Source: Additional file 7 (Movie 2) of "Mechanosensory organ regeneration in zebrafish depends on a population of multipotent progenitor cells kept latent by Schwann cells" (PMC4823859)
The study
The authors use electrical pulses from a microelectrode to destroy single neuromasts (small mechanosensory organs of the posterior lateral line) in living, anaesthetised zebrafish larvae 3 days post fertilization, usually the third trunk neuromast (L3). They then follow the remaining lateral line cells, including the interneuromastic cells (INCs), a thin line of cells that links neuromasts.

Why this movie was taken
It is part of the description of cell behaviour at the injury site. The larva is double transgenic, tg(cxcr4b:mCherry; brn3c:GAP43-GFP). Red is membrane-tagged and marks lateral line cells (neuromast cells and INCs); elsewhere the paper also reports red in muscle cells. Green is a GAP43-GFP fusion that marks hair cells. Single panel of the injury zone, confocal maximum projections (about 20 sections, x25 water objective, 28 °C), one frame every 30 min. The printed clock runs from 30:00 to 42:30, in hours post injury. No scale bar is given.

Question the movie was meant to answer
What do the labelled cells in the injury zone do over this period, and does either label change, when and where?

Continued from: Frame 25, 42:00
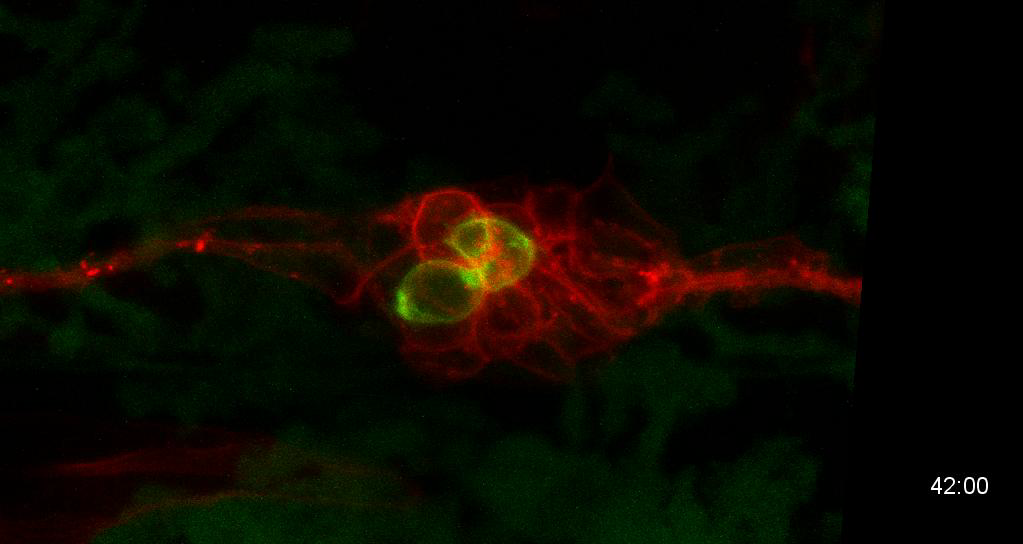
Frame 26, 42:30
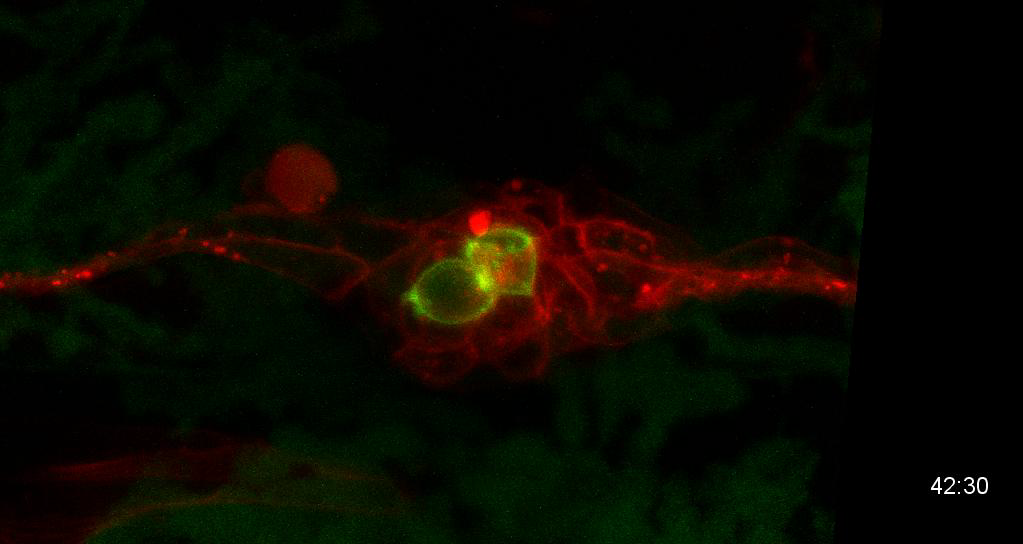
The organ probably loses a cell just as its hair cells settle. The mCherry-rich sphere, rounded for about two and a half hours, is gone, and a small, intensely bright mCherry body, under a third of its diameter, sits near its place against the hair cells. An evenly filled mCherry ball has also appeared outside the organ, beside the strand and about two sphere-widths away. The ball matches the lost sphere in diameter to within about a tenth, so it may be that cell, extruded whole and dying, with the bright body a condensed fragment left behind. The filled interior, unlike the sphere's bright rim, would need its membrane label to have spread inside; a phagocyte loaded with debris or an unrelated dying cell also fits, since nothing lay there half an hour earlier and the transfer is unseen. My earlier pre-mitotic reading of the sphere is now unlikely, although death between frames is inferred.

The two main GFP-positive cells remain joined at the bright contact and have not exchanged places. The lower one stays mostly GFP-outlined, with a pointed outer end. Its partner has become angular, keeps mCherry inside and has lost the lobe and ring over the sphere, favouring a transient protrusion over a third cell; a flattened GFP loop at its far edge leaves the count uncertain. Surrounding cells stay GFP-negative and both strands persist, so the rebuilt organ now holds hair cells within an unlabelled epithelium.

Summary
Lateral line cells left after neuromast destruction appear to rebuild a sensory epithelium first and make hair cells later. At 30:00 the mCherry lineage already bridges the injury zone as a compact cluster continuous with both strands, so the movie misses how these cells arrived and whether they began as INCs. From 30:30 to 37:00 core cells repeatedly round up and are replaced by new outlines, probably through division, though no furrow was caught. Meanwhile they converge on a bright focus, probably constricted apical membrane, and form a rosette (clearest 32:00–36:00), while slender cells wrap the core from about 33:30 as mantle cells might. The focus is largest around 31:00–32:30, then shrinks and has broken up by 37:00. brn3c GFP rises in the core at 37:30, faintly outlines two facing bodies by 38:30 and strengthens through 42:30, while the pair tilts relative to the line without exchanging places. The surrounding cells stay GFP-negative, giving the arrangement of a small neuromast: central hair cells within an unlabelled epithelium.

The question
The labelled cells reorganise from an elongated cluster into a rosette-like organ, and hair cells then appear at its centre. brn3c GFP is the label that clearly changes: it is indistinguishable from haze through 36:30, marginal at 37:00, clear at 37:30, on two facing outlines from 38:30, and about 2.5 times stronger at 42:00 than at 40:00, beside the presumed apical focus. mCherry mainly redistributes: its intense central area falls by about nine-tenths between 31:30 and 37:00 while the organ's median mCherry holds, so bleaching alone does not explain it, though depth or tilt could. The lower hair cell's outline looks mostly GFP by 41:00, in a step too abrupt to show cxcr4b shutdown. The movie answers clearly when and where hair cell label appears, but only partly what the cells do, because half-hour gaps and projection hide divisions and lineage. The key frames are 30:00, 32:00, 35:00, 38:30 and 42:30.

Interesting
1. Organisation precedes fate: a shared focus is present at 30:00, over seven hours before GFP, and has dispersed by 37:00, just before GFP rises. The apical centre may help position hair cell progenitors, and its loosening may accompany their division, but reporter delay shortens the true gap (order fairly sure, cause speculative). Image an apical marker with an atoh1a reporter, and block constriction with a timed ROCK inhibitor.

2. Paired, tilting hair cells: two GFP-positive cells face each other across a bright contact that turns from nearly perpendicular to the line at 38:30 to about 40° off at 40:00; the pair then leans to about 50° and partly returns. Newborn siblings elsewhere rock and often roll before taking opposite bundle polarity (PMC7806267). Pairing is moderately likely, since no division was seen and a third cell is not excluded; a push from the neighbouring sphere could cause the tilt. Track nuclei every few minutes, then stain bundles with phalloidin.

3. Probable cell loss: an mCherry-rich sphere beside the hair cells keeps its size from 39:30 to 42:00, then is gone at 42:30, where a small bright body lies nearby and a ball of almost the same diameter as the sphere appears outside the organ. Death or extrusion could trim surplus cells, or reflect phototoxicity; low to moderate confidence. Use annexin V or a caspase reporter with macrophage labelling, and unimaged controls.

